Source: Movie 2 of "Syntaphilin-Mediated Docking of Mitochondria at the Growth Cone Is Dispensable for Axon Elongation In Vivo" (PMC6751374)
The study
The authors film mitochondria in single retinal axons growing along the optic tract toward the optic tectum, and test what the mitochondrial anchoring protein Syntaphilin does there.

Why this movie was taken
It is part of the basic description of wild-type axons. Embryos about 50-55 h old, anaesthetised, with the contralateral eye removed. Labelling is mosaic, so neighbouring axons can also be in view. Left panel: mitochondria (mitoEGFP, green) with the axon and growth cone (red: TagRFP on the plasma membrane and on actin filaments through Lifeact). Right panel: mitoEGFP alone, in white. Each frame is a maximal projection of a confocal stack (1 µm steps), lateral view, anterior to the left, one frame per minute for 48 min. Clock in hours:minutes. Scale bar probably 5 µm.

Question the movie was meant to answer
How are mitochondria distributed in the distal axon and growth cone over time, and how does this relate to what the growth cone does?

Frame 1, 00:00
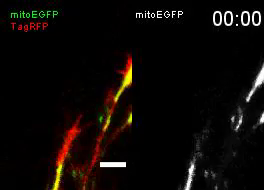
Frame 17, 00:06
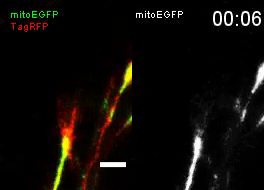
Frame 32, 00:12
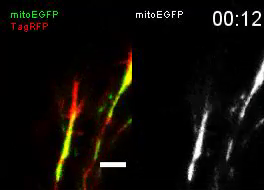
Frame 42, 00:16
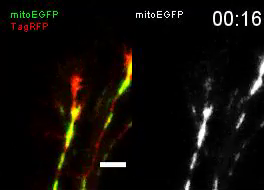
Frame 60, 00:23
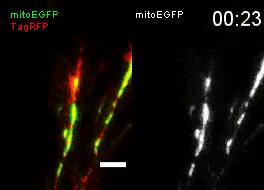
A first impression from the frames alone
The gap between the mitochondria and the front closes during pauses, and renewed extension follows within minutes. Seen: the mitochondrial column enters an almost stationary growth cone at 00:00-00:04, and the front advances afterwards. A mitochondrion reaches a stalled terminal at 00:18-00:21, and a slender process extends by 00:23. The main mass reaches the terminal's base at 00:36-00:37, and a process shoots ahead by 00:38. At 00:08-00:12 and 00:40-00:42 the order is reversed: the front leads and the mitochondria follow. Inference: this may be a two-way cycle in which arriving mitochondria, or the microtubules carrying them, prepare the next extension, and the extension then provides new track. The background describes distribution, not alternation. One axon gives only a few cycles and cannot show cause. The movie ends with the gap nearly closed, so the idea makes a prediction: extension should resume soon after 00:48.

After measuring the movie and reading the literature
Mitochondria catch up in pauses; no trigger shown
In growing zebrafish eye-nerve fibres the mitochondria fall behind when the tip advances and can catch up when it slows, as the authors reported, but in these films a catch-up was not followed by new advance more often than expected by chance.

The test this idea needs, event-triggered averages over many axons with a microtubule label, cannot be run here. The versions that could be run do not support closure as a trigger.

The movie shows one retinal axon, the advancing growth cone of Fig. 2A, with bright mitochondria packed behind a red tip. I tracked both. In the first four minutes the tip barely moves while mitochondria advance 7 um; the tip then gains 6 um in five minutes. Around 00:18-00:22 a mitochondrion enters a stalled tip, followed by a modest advance. At 00:36-00:38 a thin process shoots out with the gap still open. The reader left out an advance at 00:14-00:18 from an open gap, and retraction after the last closure.

In three wild-type movies with an advance, 3 of 10 closures are followed by more than 2 um in five minutes, or 2 of 9 without an artefact. Both valid cases are in this film, where such an advance follows 48% of all moments. No movie beats chance (p=0.24, 0.33, 0.16). Five of the ten closures are clear catch-ups, at least one in each movie. In two mutant movies the count is 0 of 7. A model in which mitochondria follow the tip fits better than its mirror in 3 of 3 wild-type movies.

Several results point the other way. Mean advance is somewhat higher at small gaps in all three wild-type movies; some gap-to-advance correlations are negative, though a non-growing cone gives the same; lagged speeds show no significant direction in this film; both mutant movies fit the mirror model better. The wild-type pausing cone kept a gap of about 3-9 um, so pausing does not always mean closure. A rigid rule would have been found (99% of simulations), a weak one only about half the time (54%), so a weak effect remains possible.

Seen: the gap opens with advance and can close when the tip slows. Untested: cause, microtubules, energy supply.

The seen part is in the source paper: distance to the edge doubles in advance and mitochondria reposition as the cone rounds up, often at a pause. Its snph mutants hold mitochondria further back when pausing yet grow normally. Nearest outside paper is PMC3823856: docked mitochondria move on while fly growth cones briefly pause. What remains new is only this small count, which does not support the preparatory cycle.

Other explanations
A. Two-way cycle: arriving mitochondria or microtubules prepare the next extension (about 10%). For: +6.2 and +2.1 um after the 00:04 and 00:20 closures; higher mean advance at small gaps. Against: 3 of 10 wild-type closures (2 of 9 without the artefact) and 0 of 7 mutant closures are followed by >2 um in 5 min; none of the tests beats chance. In the paper, snph mutant mitochondria sit further back in pausing cones while growth rate is unchanged (Fig. 7D, 7J).

B. Closure is permissive, not sufficient (about 10%). For: 2 of 3 Movie 5 front steps start at a gap <=2.5 um. Against: 0 of 4 in Movie 2, 0 of 1 in Movie 3. Too few events, and no microtubule label.

C. Artefact (about 5%). Gap is measured within a frame, so drift cancels; there are no splices; opening and closing survive 12 threshold pairs. But about half of the closures counted (5 of 10) are small changes or front-width flicker, and saturation and projection limit precision (inference).

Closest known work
PMC6751374 (source, opened). Same: gap larger in advance, repositioning on rounding or pausing, arrivals correlate with growth. Differs: no lagged or event-triggered test.

PMC3823856 (opened), nearest outside paper. Drosophila aCC growth cones in vivo. Same: docked mitochondria keep translocating forward when growth cones briefly pause. It also recounts the classical protrusion-engorgement-consolidation scheme, in which organelles are delivered to the axon tip. Differs: fly motor axon; no closure-then-extension test in the passages read.

PMC5544698 (search abstract only). Bulk forward translocation of microtubules tracks elongation in culture.

PMC7918155 (opened). Review; no statement on pause-to-extension timing in the passages returned.

Morris and Hollenbeck 1993, cited by the source, was not opened.

Left as new: only the event count here, which does not support the trigger idea.

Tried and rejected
- Reader's prediction (extension soon after 00:48): cannot be tested, the film ends there. The gap was already small from about 00:41-00:45 without extension.
- First path tracking of the main movie: mitochondrial front locked on to on-screen text; a check values used.
- Movie 3 closure at minute 12: a body-width artefact on a thin process; mitochondria had advanced only 0.2 um. It is kept in the 3 of 10 count and removed in the 2 of 9 count.
- Movie 5, minutes 41-52: gap rises to about 7 um and the front flickers, so "mitochondria close behind for an hour" holds only apart from this spell.
- Lagged speed correlation as proof of direction: rejected for Movies 2 and 5. In Movie 3 front-leads is strong (r=0.79) but significance depends on the front definition (p=0.24 body, 0.00 tip).
- Fit of the follower model alone: trend inflates it, so the mirror model was also fitted.

